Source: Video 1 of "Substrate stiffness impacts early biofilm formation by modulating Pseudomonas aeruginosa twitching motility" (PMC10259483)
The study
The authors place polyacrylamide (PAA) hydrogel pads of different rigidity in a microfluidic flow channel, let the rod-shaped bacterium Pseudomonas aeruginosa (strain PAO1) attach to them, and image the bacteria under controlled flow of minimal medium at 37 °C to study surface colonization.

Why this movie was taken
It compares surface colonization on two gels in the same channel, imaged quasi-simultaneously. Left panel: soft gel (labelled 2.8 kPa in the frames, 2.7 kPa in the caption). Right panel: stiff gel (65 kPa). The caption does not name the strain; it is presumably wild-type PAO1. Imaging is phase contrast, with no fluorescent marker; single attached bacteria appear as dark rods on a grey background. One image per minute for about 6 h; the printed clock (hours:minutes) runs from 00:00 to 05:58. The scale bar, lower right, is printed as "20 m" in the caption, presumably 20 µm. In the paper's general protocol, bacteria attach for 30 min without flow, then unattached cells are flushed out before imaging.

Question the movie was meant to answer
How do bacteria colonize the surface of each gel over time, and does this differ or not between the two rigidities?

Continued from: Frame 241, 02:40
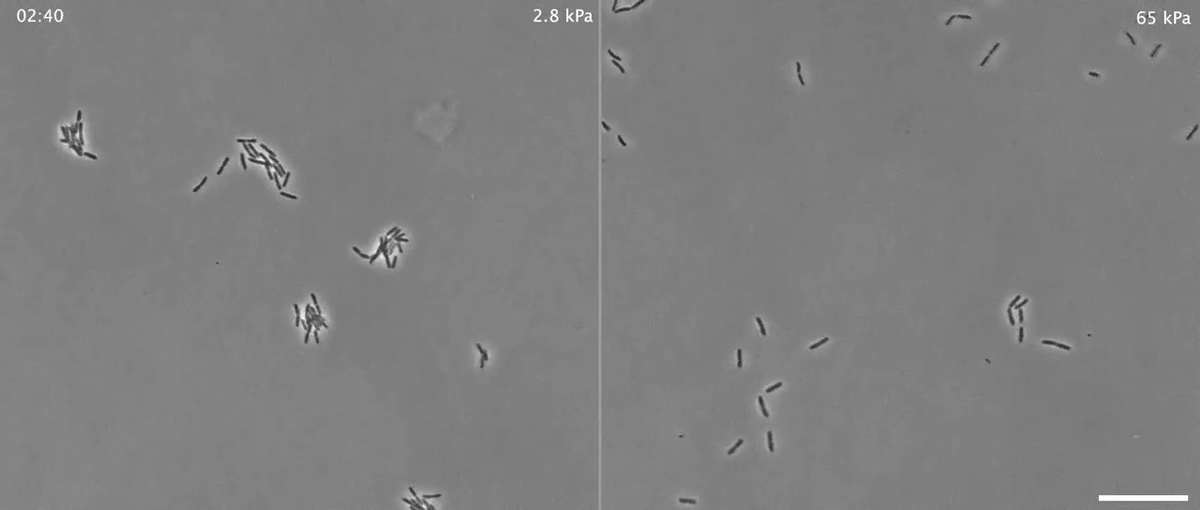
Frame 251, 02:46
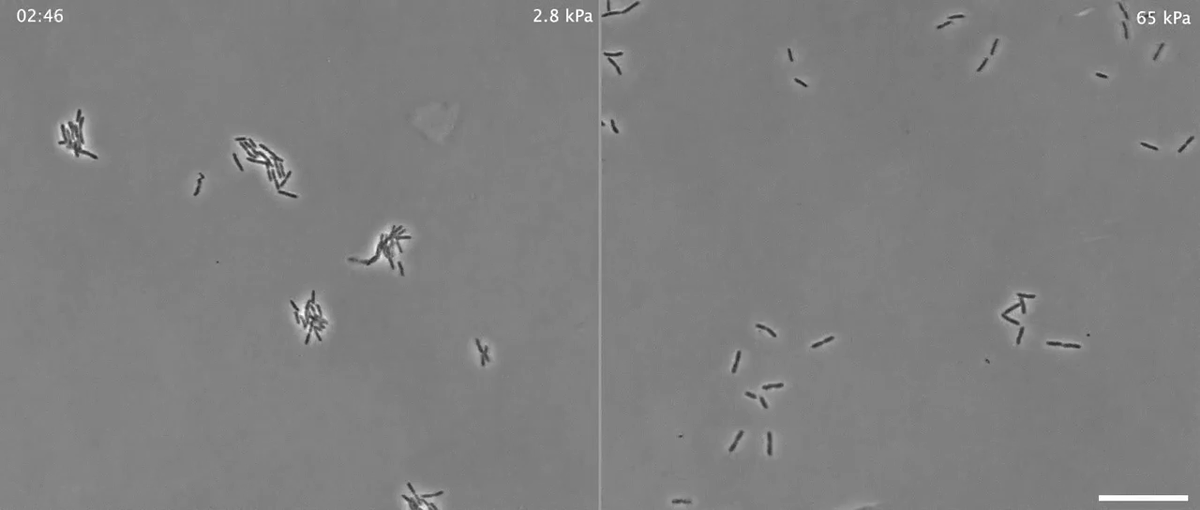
Division is producing clearly separated daughters on the stiff gel, while the soft-gel families keep their shape and lose a peripheral cell. On 65 kPa, one isolated rod splits by 02:44 and its daughters turn apart, their centres about 6-7 µm apart by 02:46; a second long rod and one in the lower cluster also become two short cells by 02:46. Separation within a minute or two outpaces growth, so pilus pulling probably helps, with flow an alternative. Another rod shows a sharp midcell constriction but stays end to end. A newcomer beside an edge cell at 02:41 stays, probably after landing.

On 2.8 kPa, the nearer escaped daughter swings through a large angle, touches an outlying kin cell at 02:42, and is gone by 02:43. Detachment is likely, though hidden overlap within the family is possible. Its sister kinks near one end by 02:46, perhaps by tilting or dividing. Leaving the family therefore need not establish a new colony.

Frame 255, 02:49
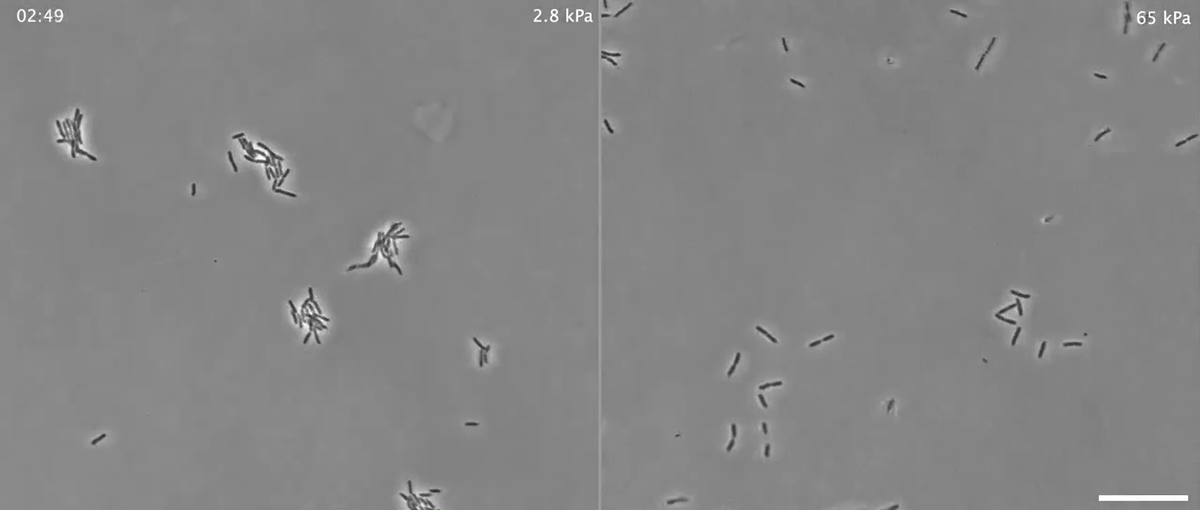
Division now coincides with cell loss on both gels, so newborn cells leave even the soft one. On 2.8 kPa, the kinked escapee straightens into two end-to-end halves at 02:47, and only one short cell remains by 02:48; this favours division over tilting as the cause of the kink, with the sister probably detaching. The middle family's outer arm swings down and back but stays joined. A rod that probably landed at 02:47 stays, one seen at 02:48 is gone a minute later, and another appears at 02:49.

On 65 kPa, two long rods split by 02:49, their daughters' centres 5-7 µm apart, while another bends at midcell. Two earlier-separated daughters disappear, one after moving several micrometres from its sister. A rod near the edge travels about 10 µm in three minutes while neighbours barely move, which strongly suggests twitching rather than drift. One separated pair instead realigns end to end, so separation is not always one-way.

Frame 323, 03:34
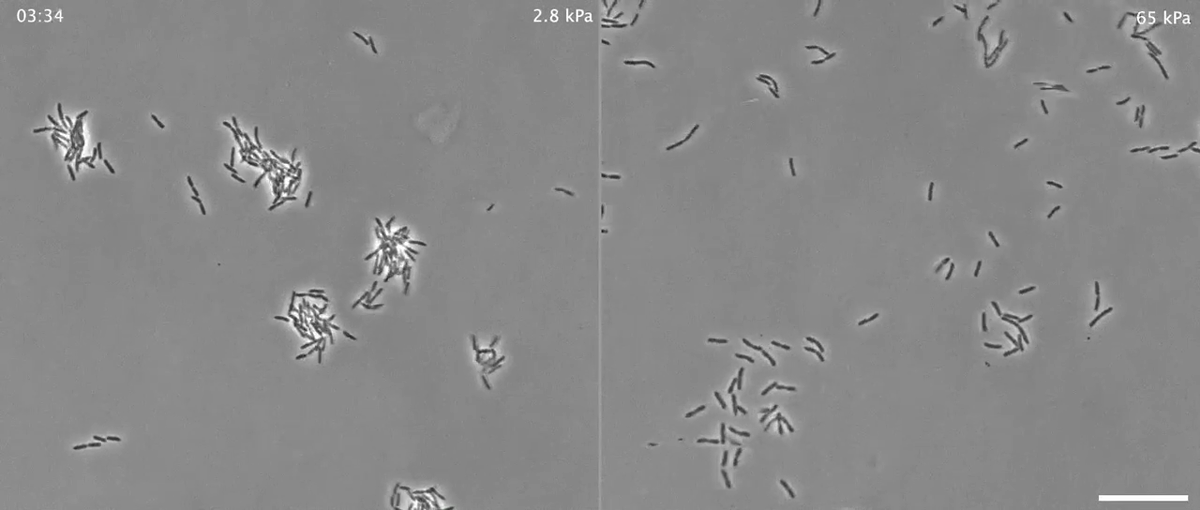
Growth continues on both gels, making dense, partly layered microcolonies on the soft one and an expanding, open population on the stiff one. On 2.8 kPa, the families roughly double, and brighter, overlapping interiors suggest that cells tilt or climb over kin, while peripheral rods splay outward. The middle family's arm stretches into an end-to-end chain by 03:04, then breaks by 03:12; its fragment grows to about five or six cells within a few micrometres. Crowding could push the chain outward and pilus pulling or flow could break it. The remaining escapee survives and divides by 03:19, so leaving a family can start a new group. Most lone arrivals since 03:12 are probably settlers from the flow.

On 65 kPa, cells also more than double, and the lower group spreads over about 30 µm with gaps between most rods. The right-hand cluster visibly sheds two rods: one slides off its side from 02:57, a second leaves its tip by 03:02, and both keep moving the same way in short steps. About four separated cells occupy their path by 03:27, so crawling alternates with division and seeds new ground. Some cells near the upper edge stay bundled, so dispersal remains incomplete.

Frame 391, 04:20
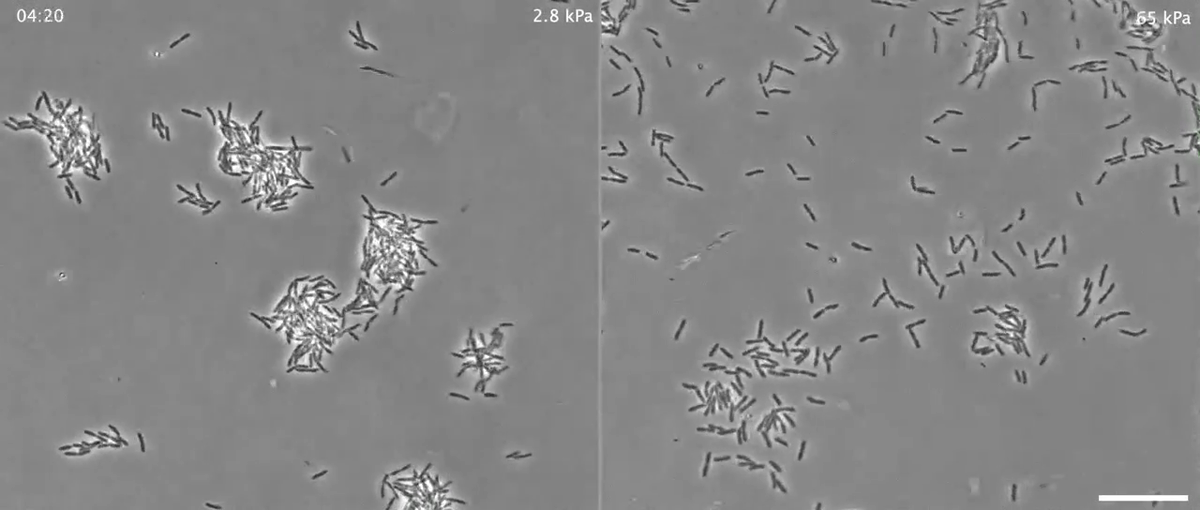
Growth is merging neighbouring families on the soft gel, while division and crawling fill the open space on the stiff one. On 2.8 kPa, the small group between the two central families, probably the broken chain fragment, keeps its place as it multiplies. The families thicken on either side, and by 04:12-04:20 the three nearly touch, so expansion rather than migration can close the gap. Bright, overlapping interiors suggest further layering. The escapee's descendants reach about seven or eight cells, and a lone settler beside them about four, all still clustered. Retention of daughters is therefore local and does not require an existing large colony.

On 65 kPa, cells again at least double, and scattered singles and V-shaped pairs occupy the formerly sparse centre, with landing probably contributing. Yet dense bundles also form near the upper edge and within both lower groups, with bright overlap at the upper edge. There, division probably outpaces dispersal, so the contrast is becoming one of degree: mostly spread versus mostly compact.

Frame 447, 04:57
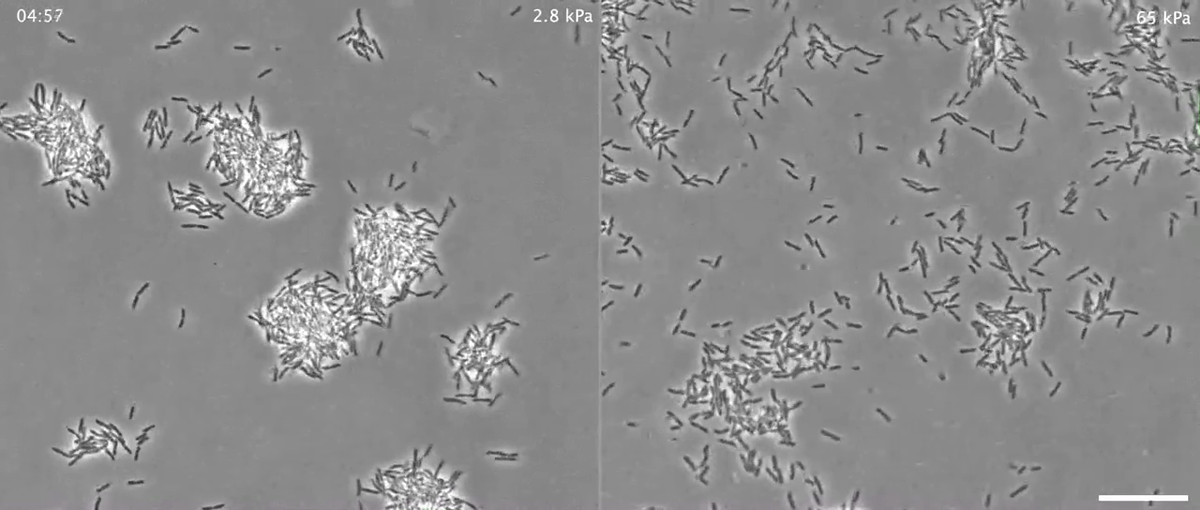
Growth on the soft gel is increasingly going upward, while on the stiff gel it both thickens clusters and pushes cells outward. On 2.8 kPa, the two central families and the fragment between them now form one continuous colony. Over roughly one doubling time, colony footprints grow only by about 40-60%, least in the central colony, while their interiors become bright and hard to resolve into single rods. Layering of tilted or stacked daughters is the likely reason, though detachment could also limit spread. Retention still leaks at the margin: one rod leaves the upper central family's tip by 04:38, and the single rod beside it gives way to several short, separated cells by 04:51, through division, landing or both.

On 65 kPa, cells again roughly double. The lower group merges into a dense, partly overlapping patch, but most of its rods remain distinguishable. The upper-edge bundle sends out a trail of rods about 15 µm long by 04:51, consistent with crawling, though division in line could contribute.

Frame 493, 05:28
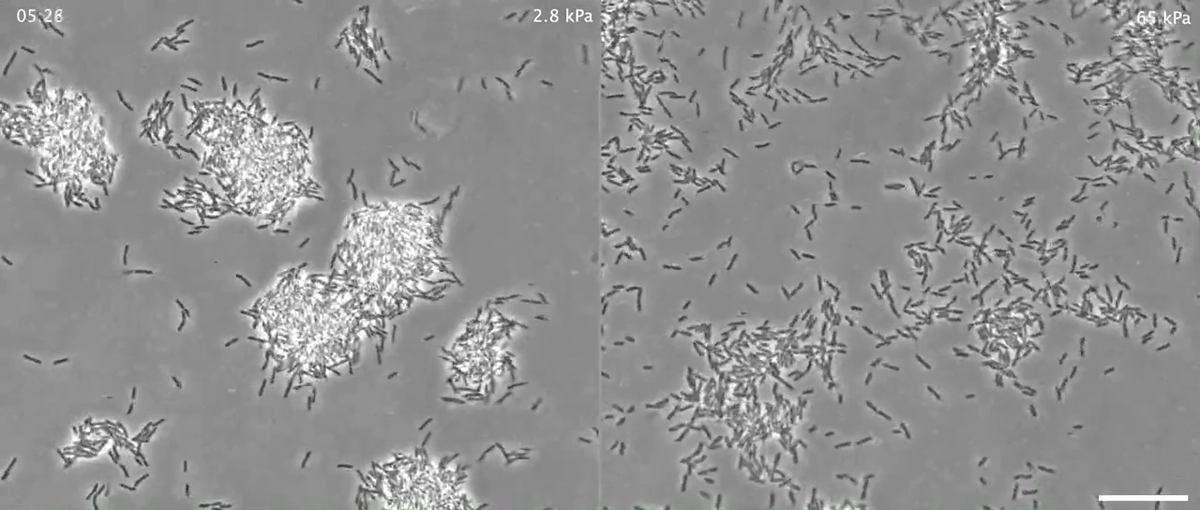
The colonies on the soft gel are filling in and absorbing nearby satellite groups, while cells on the stiff gel build a loose network. On 2.8 kPa, the junction between the two central families thickens. The satellite founded by the escaped cell grows back into contact with the upper family it came from, first through a single bridging rod around 05:06-05:10, so local growth can undo an early departure. Colony interiors become more uniformly bright, consistent with further layering. More singles and small groups also dot the bare gel, probably from landing and division. One lone pair lengthens, then two rods lie roughly 5-10 µm away in an L by 05:28, so crawling probably still occurs there, although replacement can't be excluded. At 05:12 haze blurs the colonies, but they reappear intact, again an optical disturbance without visible stripping.

On 65 kPa, the right-hand cluster joins its outlying group through loosely spaced rods, and the upper-edge trail thickens and reaches toward them. Crawling plus division could build these links. The lower patch also thickens, yet most of its rods remain distinguishable.

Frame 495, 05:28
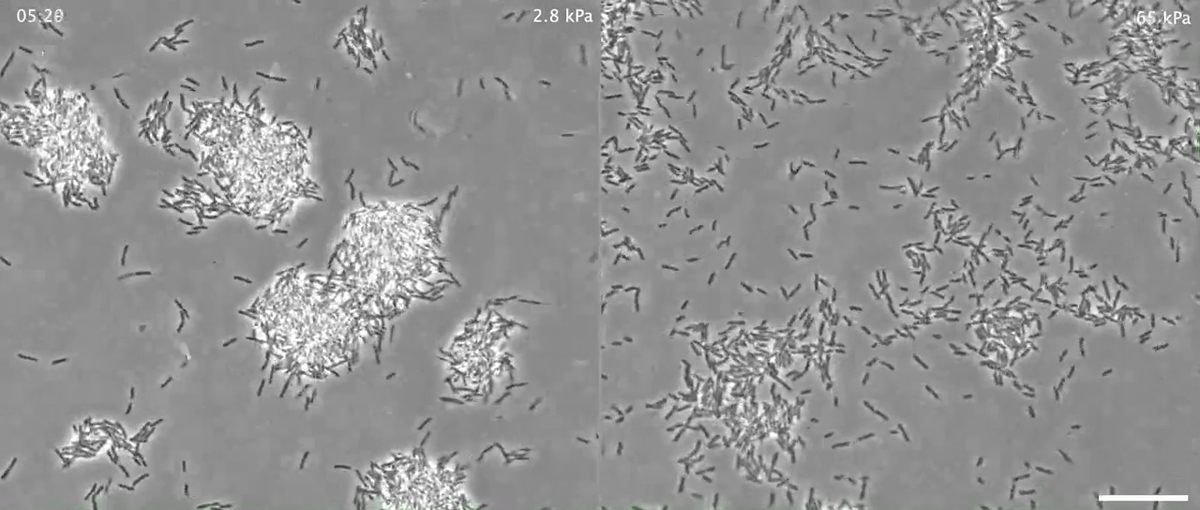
The large colonies on the soft gel hold together over this single minute, to 05:29 on the printed clock, while only loosely attached cells around them change. On 2.8 kPa, the bright, layered interiors and the junction between the two central families keep their arrangement, and the rods splayed at their margins barely move. Cohesion is therefore steady on this timescale, and growth of about a tenth of a micrometre per cell is too slow to show. Isolated cells are less secure: one short rod near the lower-left group swings to a new angle and shifts slightly, probably pivoting on one pole, and a couple of rods in the sparse upper area are no longer visible, most likely detached, though crawling out of place is possible. A bright, blurred body near a V-shaped pair may be a cell or debris passing above the gel.

On 65 kPa, a few scattered rods turn or shift slightly, but the links between clusters persist, so the open network is not visibly reorganized.

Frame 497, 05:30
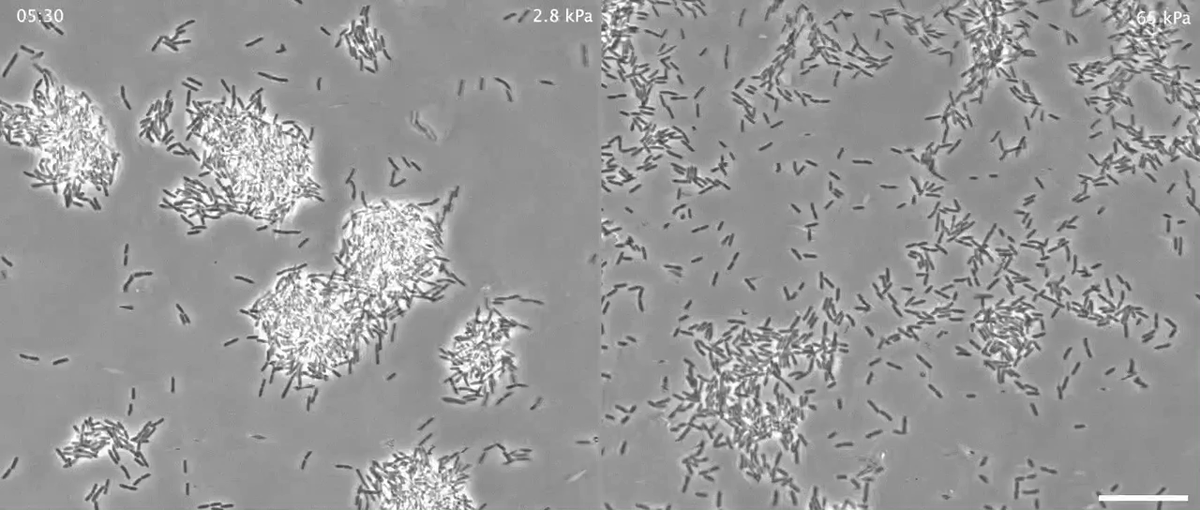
Cells outside the colonies on the soft gel are dividing and hinging, while the colonies themselves hold their form. On 2.8 kPa, one isolated rod now shows a clear break at mid-length, its halves still end to end, so it has probably just finished septation without the daughters dispersing. Below it, the paler half of a near-straight pair swings down into a sharp angle while keeping its contact, and the curved chain nearby folds so that two short cells lie side by side. Growth is too slow for such turns within a minute or two; pilus pulling or flow acting on cells held by one pole could drive them. A dark spot nearby is replaced by a short, tapered rod about 5 µm away, either an upright cell that crawled and tipped or a new arrival. The bright, blurred body is gone, supporting a passing object.

On 65 kPa, scattered rods pivot, and a small pair newly appears in open space, probably by landing, while the cluster links persist.

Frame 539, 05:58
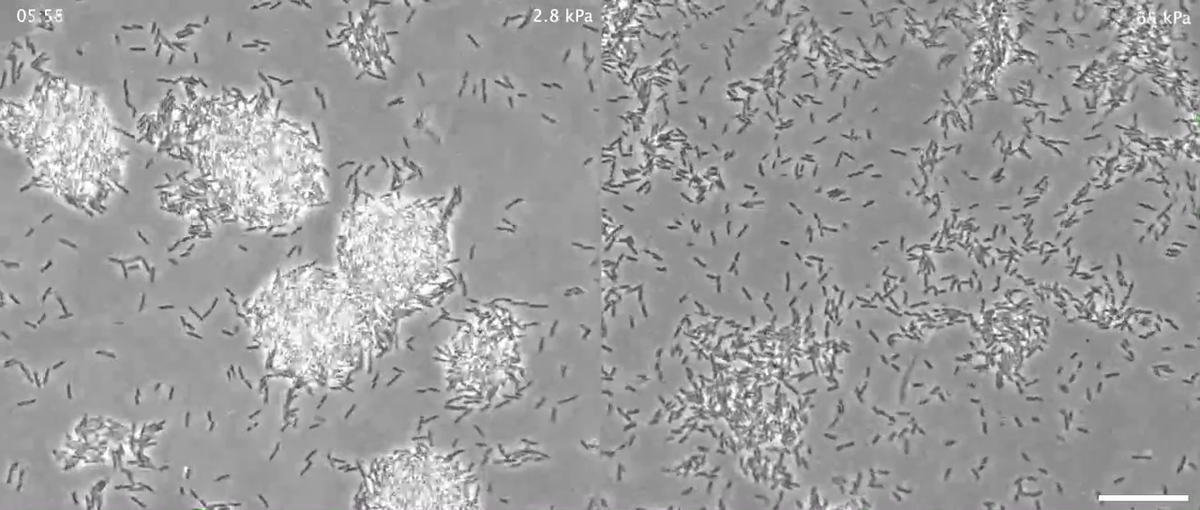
Growth and recruitment finish the movie with two different layouts: probably dome-like colonies on the soft gel, and a connected, spread population on the stiff one. On 2.8 kPa, the large colonies' footprints grow only slightly while their interiors become bright and hard to resolve, consistent with further layering, though the last image is somewhat blurred. The group beside the upper colony thickens until the two merge, and the upper-left colony now almost touches them. Between colonies, singles, V-shaped pairs and small chains roughly double in number in 28 minutes, about what division alone would give. Landing, perhaps of cells shed from the colonies, need add little, and a few groups are starting out there.

On 65 kPa, scattered rods fill the gaps fairly evenly while the cluster links persist. The lower patch and upper-edge bundle gain bright overlap, so layering probably begins there too. Both gels thus support growth and differ mainly in how far daughters spread. More effective pilus-driven crawling on the stiff gel is the likely, though here untested, reason: on PEG hydrogels, cells that barely twitch build domes and motile ones spread (PMC10127718).

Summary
*Pseudomonas aeruginosa* colonizes both gels through growth, landing, detachment and surface movement, and the layout depends on where daughters go. At 00:00 each field holds only a few founders. Through 01:54, many soft-gel newborns detach soon after division; those that stay slide and pivot beside kin. Meanwhile some stiff-gel cells travel 20-35 µm, probably by pilus-driven twitching. Both gels lose and gain cells. By 01:54 the soft gel holds tight families and the stiff gel a few cells, some newly separated.

From 02:40 growth dominates on both gels, with doubling in roughly 30-40 min. By 04:20 the soft-gel families are dense and bright inside, consistent with layering, whereas stiff-gel cells occupy open space as singles, V-shaped pairs and looser clusters. Neighbouring soft-gel families merge by 04:57. At 05:58 the soft gel carries compact, probably dome-like colonies with scattered cells between them; the stiff gel carries a connected, spread population with a few layered patches.

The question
Colonization differs between these two fields. On 2.8 kPa, descendants accumulate near their founders as compact colonies; on 65 kPa, they spread more evenly and link into a loose network. At 04:20 cells cover similar fractions of the two fields (about 16% and 20%), but they reach about a third of 7 µm squares on the soft gel and half on the stiff one. By the end this gap narrows as single cells fill the soft gel. The movie answers only partly whether rigidity is the cause: there is one field per gel, founders are few, and cells enter from outside. Gel chemistry or mesh could also differ; on PEG hydrogels, twitching speed followed mesh size better than stiffness (PMC10127718). Mechanism is untested. In the first two hours, steps per minute are similar on both gels (median about 0.4 µm, with touching cells tracked together), but only on the stiff gel do some tracks add up to more than 20 µm. Better net travel by pili fits this, yet no pilus mutant or pilus label is shown.

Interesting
1. Dispersal on the stiff gel is uneven: a dense bundle lies near the upper edge at 04:20 while nearby cells are scattered. Lineages may differ in pilus activity or c-di-GMP, or cells may gather locally. The unevenness is clear; the cause is a guess. Lineage tracking with a c-di-GMP reporter could test it.

2. Soft-gel sisters swing 2-3 µm within a minute and return (00:40-00:43), gaining little distance. One pole may anchor them while pili or flow move the rest. I am confident of the motion, less of pili. Labelled pili, *pilA* or *pilTU* mutants, exopolysaccharide mutants and altered flow would separate these.

3. Soft-gel cells between colonies increase about sixfold between 04:20 and 05:58, many spaced apart rather than clustered. Division alone could nearly supply this, but not their spacing. Colonies may seed the surface by shedding cells, or deposited matrix may ease crawling. The increase is clear; its source is uncertain. Differently labelled founders, plus clean medium with and without upstream colonies, would test this.

